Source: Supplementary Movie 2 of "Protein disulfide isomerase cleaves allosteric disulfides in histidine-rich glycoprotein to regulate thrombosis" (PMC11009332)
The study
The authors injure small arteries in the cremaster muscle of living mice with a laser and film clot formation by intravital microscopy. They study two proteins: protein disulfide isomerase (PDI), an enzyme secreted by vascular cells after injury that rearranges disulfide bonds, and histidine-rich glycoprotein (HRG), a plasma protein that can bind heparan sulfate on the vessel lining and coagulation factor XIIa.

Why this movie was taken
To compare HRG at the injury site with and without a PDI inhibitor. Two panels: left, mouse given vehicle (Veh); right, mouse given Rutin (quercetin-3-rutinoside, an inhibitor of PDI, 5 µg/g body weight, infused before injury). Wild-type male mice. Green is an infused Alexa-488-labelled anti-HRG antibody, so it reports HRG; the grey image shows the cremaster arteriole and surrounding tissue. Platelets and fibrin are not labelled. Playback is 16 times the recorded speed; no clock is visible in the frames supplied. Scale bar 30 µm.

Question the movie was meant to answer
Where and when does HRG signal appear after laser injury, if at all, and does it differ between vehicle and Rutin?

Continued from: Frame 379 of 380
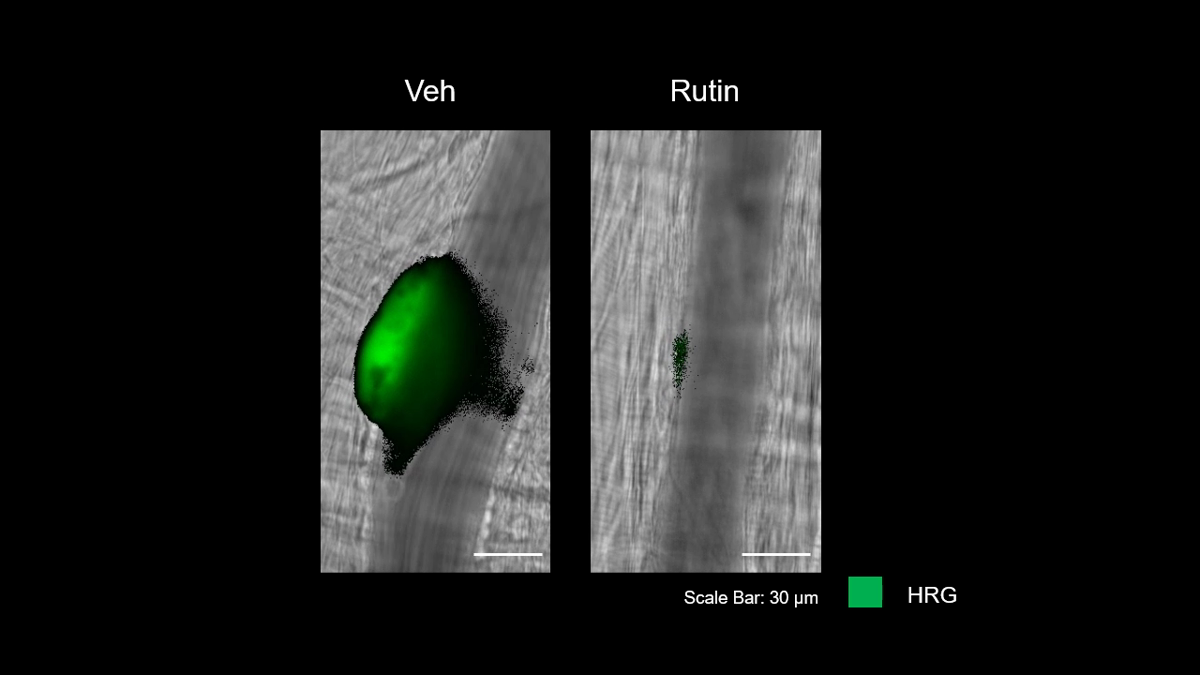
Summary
Endothelium normally keeps arteriolar blood fluid; injury recruits platelets and coagulation and can expose sites that hold plasma HRG. No clock is shown, so times are frame numbers. Both vessels began open, without concentrated HRG (frame 1). The vehicle wall was injured at frame 24, with the first faint HRG in that frame and a clear deposit by 27. Its wall-bound signal lengthened until about frame 37, then withdrew from one tail and thickened around a core. The footprint was nearly set by frame 149, but the core kept brightening, about fivefold at its peak from frame 37 to 370, levelling only at the very end, near 98 µm long. Size was steady while HRG content rose. Streaked blood kept passing. Signal toward the facing wall came and went, was never a proven bridge, and still touched that wall at the end.

The Rutin vessel's response began at frame 27 and formed a clear strip by 30. It neared its full size by 37, fluctuated with maxima near frames 98 and 181, partly with focus, and declined from about 269 to roughly 25–30 by 7 µm at 379, with the lumen open.

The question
HRG appears at the injured wall within a few frames of injury in both mice, so Rutin did not abolish early capture (frames 24–37). The responses then diverge: the vehicle deposit grows and brightens, while the Rutin strip stays small and fades (frames 119, 269, 379). The movie answers where and when clearly, and the treatment difference only partly. The Rutin strip looked brighter until about frame 119, but it is about five times grainier at equal brightness, so it was probably displayed at higher gain and the real difference may be larger than it looks. One vessel per treatment, unmatched injury size and focus drift prevent attributing the difference to PDI. In this injury model, PDI inhibition also blocks platelet thrombus growth [PMC5321760], so less HRG could simply follow from a smaller thrombus.

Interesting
The densest vehicle HRG lies on the old wall line, with the deposit bulging into tissue (frames 119–379). HRG may bind damaged wall or leaked plasma. The study's companion movie of HRG and platelets supports this: control antibody gives no signal at the wound, HRG also lies on the tissue side of the platelets, and with platelet aggregation blocked by eptifibatide HRG stays after most platelets leave. Simple antibody trapping is therefore unlikely. Its untreated vessel also carries clear HRG on the facing wall, so that signal may be partly real here. Confocal stacks with endothelial and fibrin labels would test this. Confidence is moderate.

HRG capture may have two phases: rapid wall binding in both mice, then sustained accumulation only in vehicle. PDI might support the second phase through platelets, fibrin or exposed ligand. Another companion movie shows antithrombin along the walls and in a large deposit with Rutin but little with vehicle, which fits HRG and antithrombin competing for heparan sulfate, though its vessels already differ before injury. Confidence is low to moderate. Size-matched injuries, heparanase treatment and identical display settings would separate these causes; photobleaching labelled HRG would measure turnover.

Both vessels appear to constrict after injury. The Rutin lumen narrows at three levels, from about 39 to 26 µm at one end by frame 90, and partly reopens to about 36 µm by 378; the vehicle wall beyond its deposit moves about 9 µm inward by frame 149 and partly returns. This fits vasoconstriction that does not need PDI, but focus or tissue shift could contribute. Confidence is moderate; diameter tracking with labelled endothelium and a vasodilator would test it.

